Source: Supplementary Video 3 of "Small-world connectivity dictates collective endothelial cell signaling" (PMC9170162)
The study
The authors image calcium in single endothelial cells, the layer lining blood vessels, in fields of about 1,000 cells. Intact mesenteric arteries from male Sprague-Dawley rats are cut open and pinned flat, and network analysis is used to study how the cells communicate.

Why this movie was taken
It compares two activators, acetylcholine and histamine, in the same preparation, each at its EC25 (25% effective concentration). Cells are loaded with the calcium indicator Cal-520 (brighter when calcium rises) and imaged by widefield epifluorescence. Upper left: acetylcholine, activity in green. Upper right: histamine, activity in magenta. In both, activity is overlaid on a grey image of the field, probably Cal-520 fluorescence. Bottom: both activities overlaid on black, although the two drugs were given separately. The paper's recordings were made at 10 Hz; no clock is printed and the playback speed is not stated. Scale bars 50 µm.

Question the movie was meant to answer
Which cells in the field show calcium activity with each agonist, and how do the two patterns compare in space?

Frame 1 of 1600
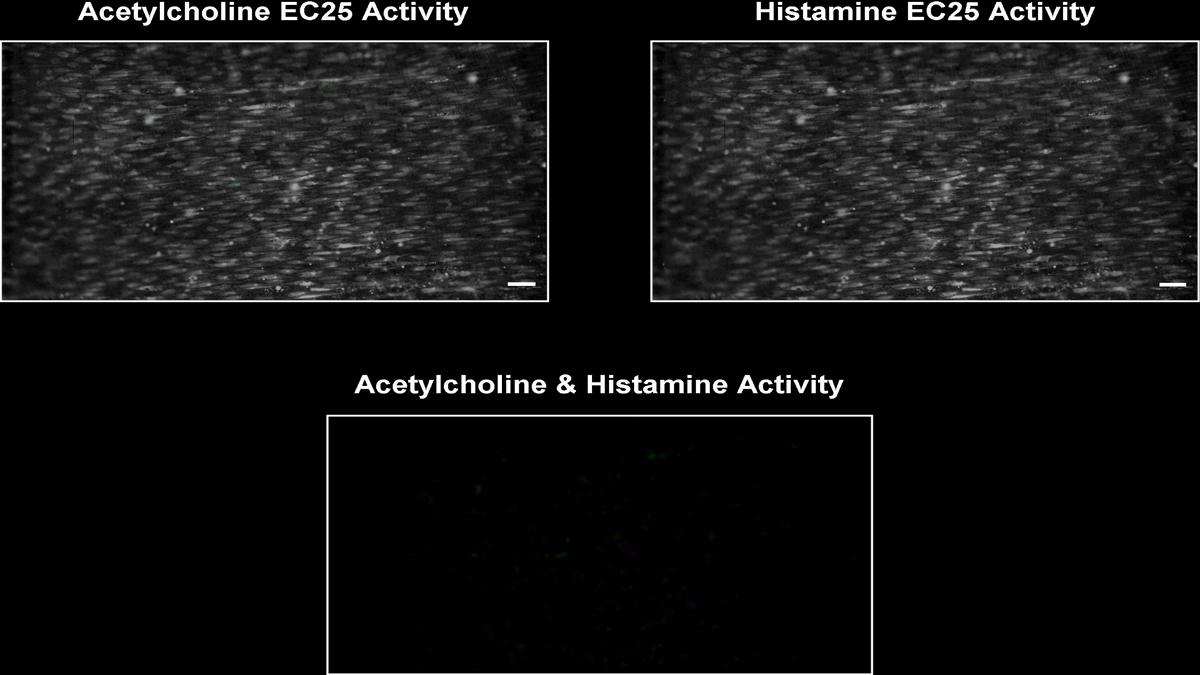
The endothelium here is a single sheet of roughly a thousand living cells lining an opened rat mesenteric artery. The cells are spindle-shaped and lie nearly parallel, as endothelium aligned by blood flow does, so their long axis probably marks the vessel's length. Acetylcholine and histamine reach these cells through different receptors, in other work mainly muscarinic M3 and histamine H1. Both receptors couple through Gq and phospholipase C to IP3, which releases calcium from the endoplasmic reticulum. Calcium then drives nitric oxide production and opens potassium channels, relaxing the underlying muscle. Neighbouring cells also pass signals to each other, long credited to gap junctions, although recent work on intact resistance arteries argues that IP3-driven waves spread without them (PMC12243451). Since the downstream pathway is largely common, giving each drug at EC25 tests whether the same cells are sensitive to both or whether each agonist recruits its own population.

The sheet is now close to rest. Cal-520 outlines the cells in both recordings, but their uneven brightness probably reflects dye loading and focus as well as resting calcium, so it does not identify responders. The activity overlay holds only faint, scattered, cell-sized or smaller specks from each recording, which could be small spontaneous calcium events or noise. No coordinated response to either agonist has begun.

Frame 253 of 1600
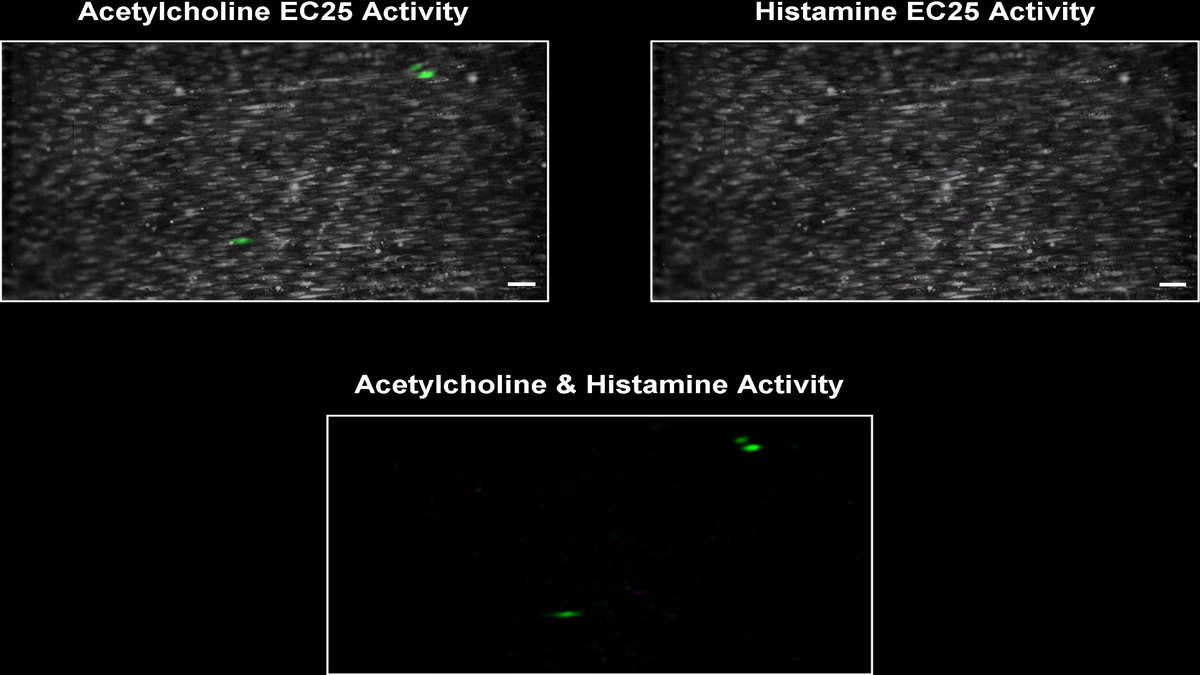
Three cells in the acetylcholine recording now raise calcium strongly, while the rest of the sheet stays quiet. Two lie side by side, one brighter than the other, and the third is about 460 µm away. In each, the Cal-520 activity takes the elongated shape of a cell, so calcium has probably risen through much of the cytoplasm rather than at a single release site, as IP3-driven release would allow. Within the pair the brighter cell rises first and its neighbour joins about ten frames later, which could reflect a signal passed between them or simply similar sensitivity. The distant cell, with silent cells between, more likely fired independently.

Before this, activity was sparse and transient. Three other acetylcholine cells pulsed once each, while in the histamine recording one cell near the upper edge pulsed repeatedly and a few isolated spots lit elsewhere. A cell that keeps firing in so quiet a sheet may be spontaneously active before the drug arrives, or among the most sensitive responders; drug timing is not marked. Histamine has not yet recruited a clear group of cells, so the two patterns cannot yet be compared.

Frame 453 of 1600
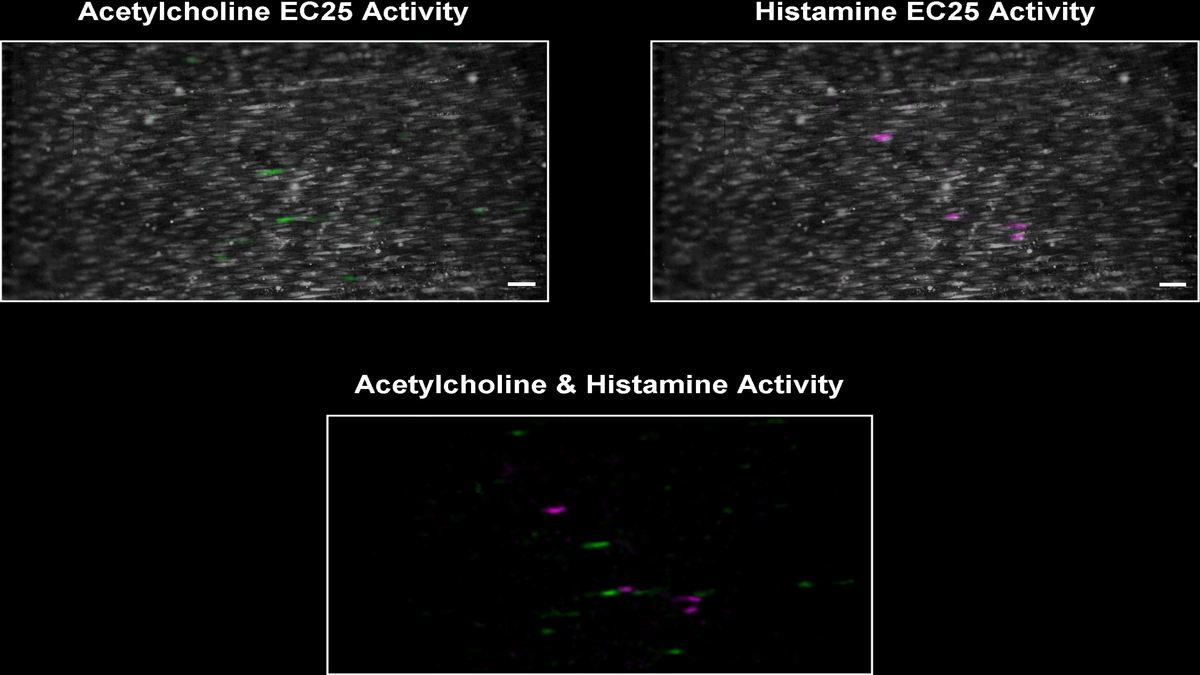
Both recordings now show scattered cells raising calcium, and for the first time histamine has a clear set of responders. After a handful of isolated pulses, activity climbs in both from about frame 340 and stays up, so this is probably when the drugs begin to act, though their arrival is not marked. One of the three early acetylcholine cells fires twice more, which makes it either spontaneously active or very sensitive; most other responders are new cells that light and fade in turn.

The overlay probably marks calcium while it is climbing rather than its level. Pulses rise and fall almost symmetrically, typically lasting about 20 frames, and leave nothing behind, whereas in the same study's fluorescence recordings calcium falls more slowly than it rises. A vanished signal therefore means that IP3-driven release has stopped raising calcium, not that pumps have already cleared it.

Several acetylcholine cells and about four histamine cells are active now, two of the latter close neighbours. No wave spreads outward from them. Near mid-field, acetylcholine and histamine responders lie side by side with little overlap. This hints at separate sensitive populations, perhaps through differing receptor abundance, but with such brief signals, non-overlap at one instant cannot establish it.

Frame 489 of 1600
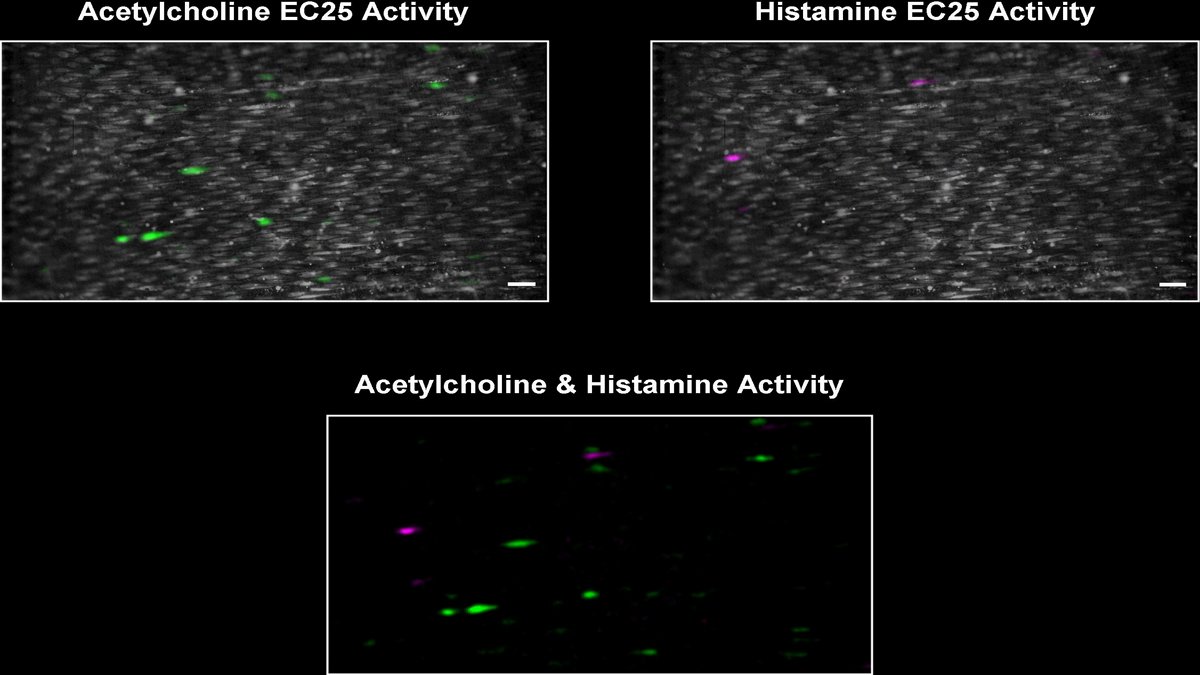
Calcium is being released as a travelling signal within individual responders, while the set of active cells keeps turning over. Near mid-field and at one edge, two acetylcholine responders show Cal-520 activity that brightens while moving along the cell axis, then dims; the mid-field one covers nearly 60 µm. That is about the length of a long cell, so it is probably an intracellular wave: calcium released at one site sensitises neighbouring IP3 receptors. Transfer to an end-to-end neighbour is possible, because cell borders are not resolved. This refines my earlier reading of a uniform rise through the cytoplasm.

Histamine's four earlier responders have faded, one after a bright peak, and two distant cells have risen. Two acetylcholine cells lying close end to end also rose almost together, with no clear order, so coupling remains unproven. Activity does not spread across the sheet. In one cluster, a histamine responder sits between two acetylcholine responders without obvious overlap, supporting interleaved populations at fine scale, though brief firing still limits that conclusion.

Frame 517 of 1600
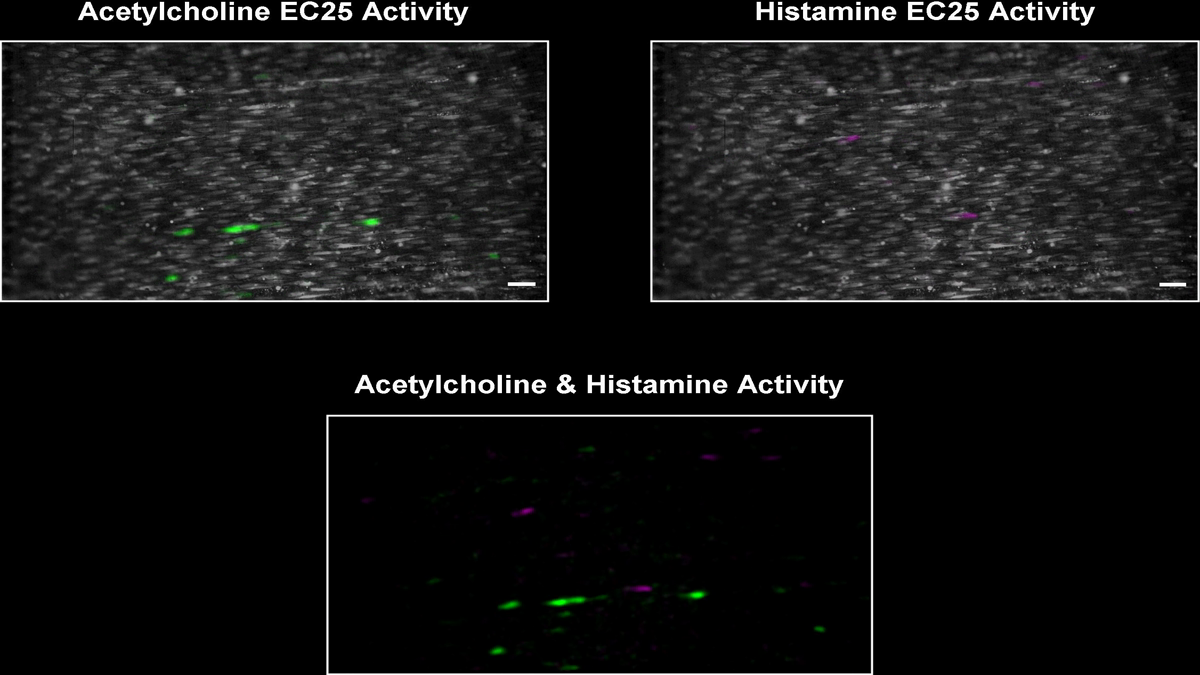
Individual responders reach the end of their calcium rises while fresh cells take over. In both recordings several follow the same course: Cal-520 activity first lies along the cell, then condenses into a short, brighter centre and fades. If the overlay marks climbing calcium, the centre is probably the last part of the cell still rising, perhaps the thick nuclear region reached late by calcium released elsewhere, rather than a place that clears slowly. Fading then marks the end of the rise, and calcium in these cells may still be high.

With acetylcholine, the lower pair and the mid-field cell have fallen quiet, and a row of cells along the vessel axis has risen. The far member rises first, then cells closer to the fading pair, so no single wave sweeps the row; local coupling or similar sensitivity could explain the grouping.

Histamine's two responders have also faded, and two others have risen weakly. One lies within the acetylcholine row, without obvious overlap, again consistent with interleaved responders.

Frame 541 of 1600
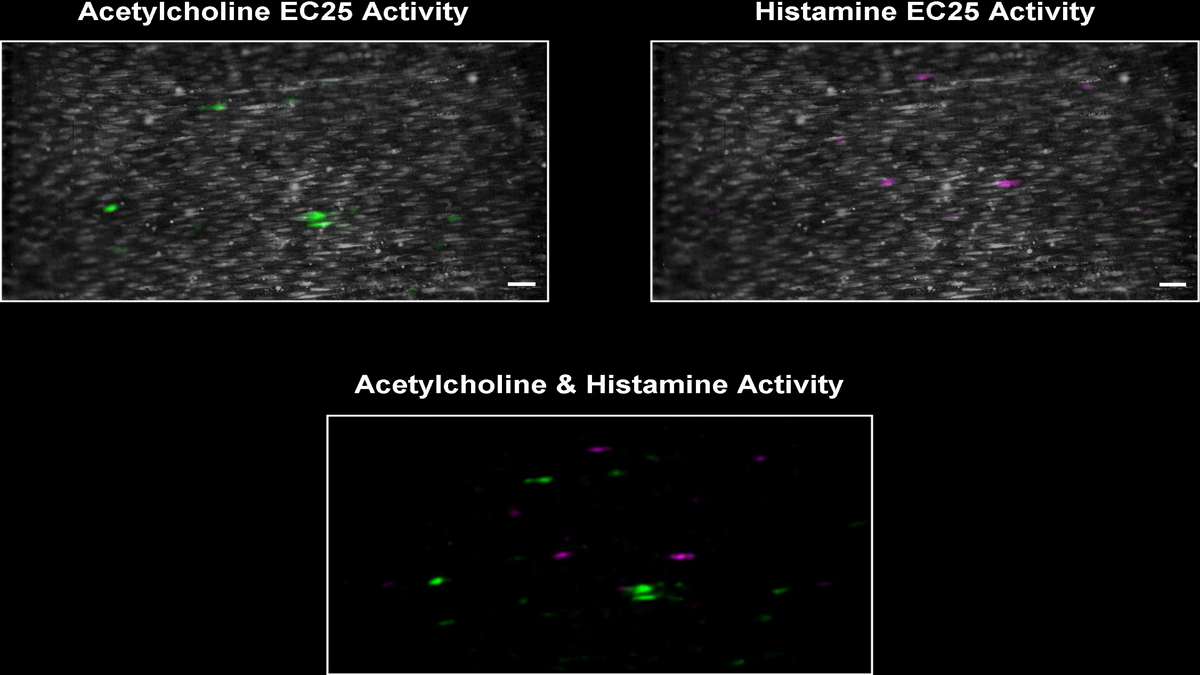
Activity passes to fresh cells again, and one site now looks sensitive to both drugs. As the acetylcholine row fades, at least two side-by-side cells in its gap rise from faint strands to a bright cluster, almost together. Their activity follows pulses on both sides of the gap, so local coupling could have helped recruit them, but shared sensitivity fits equally well and no wave crosses the gap.

The cluster's upper cell lies almost exactly where the histamine responder within the row was active and has since faded. This weakens my reading of that spot as interleaved, non-overlapping responders: one cell, or two immediate neighbours, probably responds to both agonists at different times, which instantaneous overlap would miss.

Elsewhere, acetylcholine recruits isolated cells far from the cluster. In the histamine recording, a distant cell pulses and dims, two mid-field cells strengthen, and another rises late. Both responses remain sparse, asynchronous and confined to cells or small groups.

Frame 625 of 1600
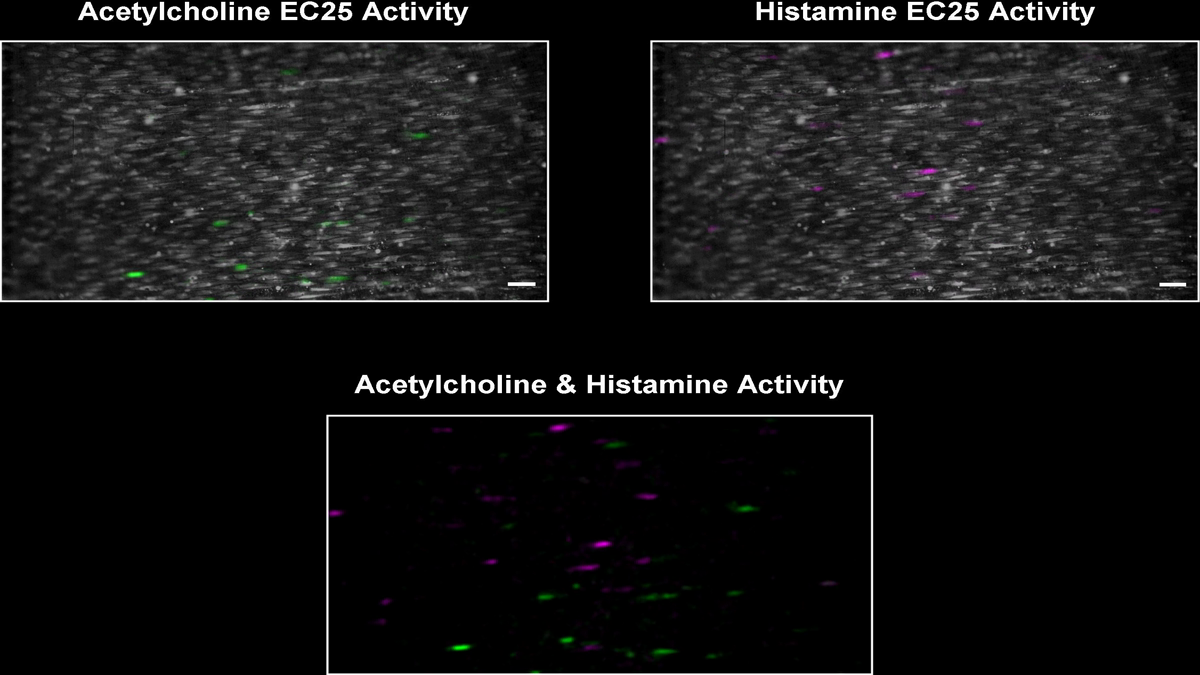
Histamine now recruits many cells together, after a lull in which its responders fell to only faint activity. Its earlier pulses faded one after another; about a dozen cells then rose within a short interval, spread across the sheet with quiet cells between them. This scatter argues against a wave passed from cell to cell. A shared cue, such as histamine continuing to build up, would reach sensitive cells at similar times. Histamine's earlier pulses were already well above the sparse starting rate, so they were probably drug responses too, from cells with a lower threshold.

Acetylcholine never falls so quiet. A neighbour of the fading cluster gives the strongest pulse, then activity passes to scattered cells toward the lower edge, without a continuous front.

Pulses in both recordings again condense from elongated streaks to short centres. Most current responders do not overlap, but signals from the two drugs coincide first at one site near the lower edge and later, weakly, at another toward the right, so a few cells probably respond to both.

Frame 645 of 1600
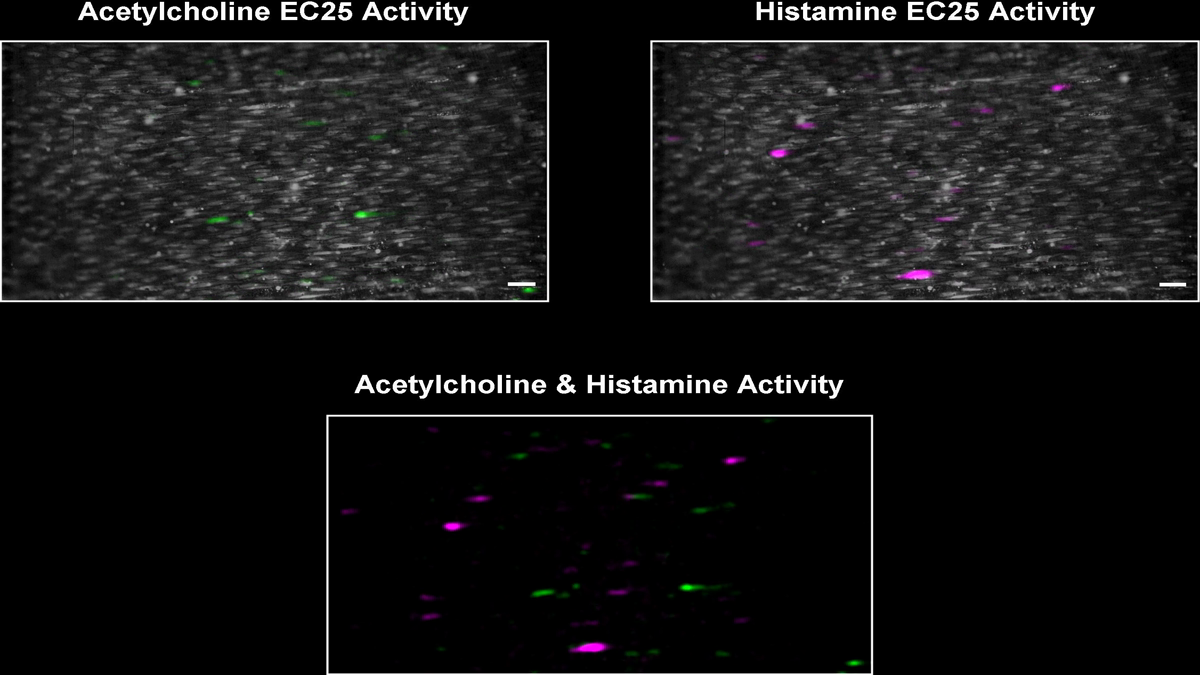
Histamine's recruitment goes on to a peak of about eighteen active sites near frame 637, then thins to fewer but stronger calcium rises. Most of the earlier responders fade, while one near the lower edge grows steadily from a faint patch into the largest signal so far. It may be one strongly activated cell or two adjoining cells. Two distant cells then rise late, one very brightly, with largely quiet sheet between them. The cells therefore probably share a drug stimulus but differ in sensitivity and delay, with no spreading wave.

Acetylcholine hands over similarly: the bright lower-edge cell fades, a far corner cell rises, and a right-hand cell lights as a streak, then concentrates at one end. A pulse reappears almost where a mid-field one had dimmed, suggesting repeat firing or an immediate neighbour.

In the upper mid-field, the acetylcholine and histamine signals partly overlap. This is the clearest evidence yet for a dual-sensitive cell, although overlapping neighbours remain possible. Because the drugs were given separately, the shared location matters, not the coincidence in time. Most responders still occupy separate sites.

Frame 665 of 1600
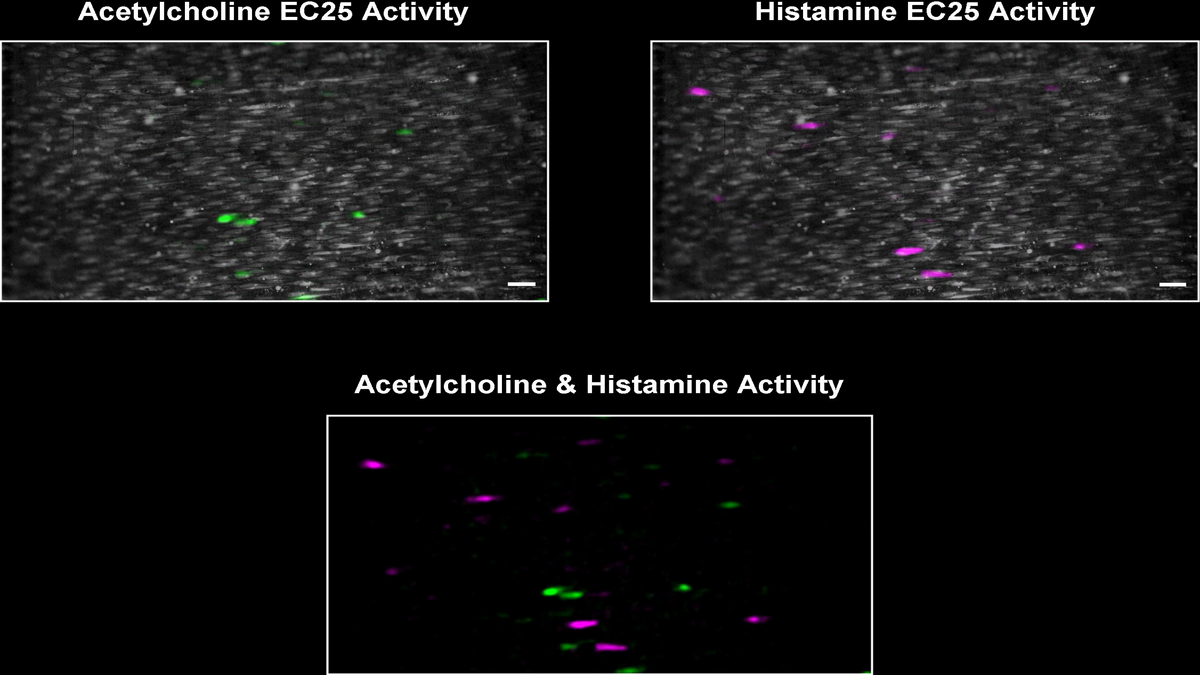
Calcium activity is passing between close neighbours in both recordings, giving a stronger hint of local coupling. With acetylcholine, the left mid-field cell brightens and shortens, and only then does an adjoining signal rise at its end. That order fits a signal passed from cell to cell, but the second cell may simply respond later, and nothing spreads beyond the pair.

With histamine, the large lower-edge signal loses its first-lit side while its other end persists. This fits two end-to-end cells with offset pulses, although calcium travelling within one long cell remains possible. Meanwhile, a second cell a few cell widths away climbs from faint to bright. Yet another cell near a far corner rises late with quiet sheet around it, so local spread cannot explain all recruitment.

The shared upper mid-field site has nearly gone quiet. In the lower mid-field, acetylcholine and histamine responders now interleave closely without clear overlap, as expected if neighbouring cells differ in sensitivity to each drug.

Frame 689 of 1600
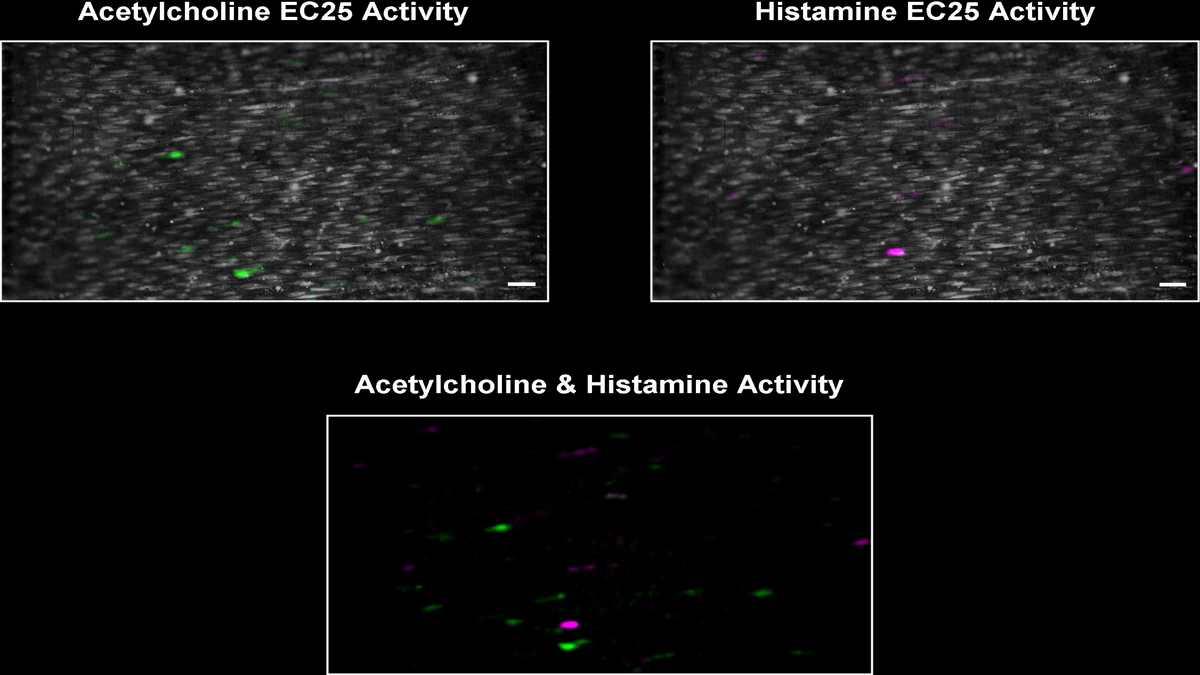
Histamine's burst of recruitment has thinned to a few cells, while acetylcholine keeps activating fresh ones. Under histamine, the late corner cell builds to a broad peak, contracts to a short centre and falls almost silent. The large lower-edge signal and most others fade sooner, and only a faint cell at one edge rises. The second lower cell, a few cell widths from where the large signal was, stays active longest and is still bright as it condenses, so neighbouring cells probably differ in how long release outpaces calcium removal.

Under acetylcholine, the mid-field pair completes its handover: the first cell fades, and the second peaks, condenses around its own centre and dims. Separate centres support two cells firing in sequence, but no onward spread is visible. A lower cell strengthens, and distant cells rise independently.

In the upper mid-field, weak activity from both drugs coincides in one streak, again suggesting a dual-sensitive cell, though faint signals make this tentative. The strongest responders still occupy separate sites, a few cell widths apart in the lower field.

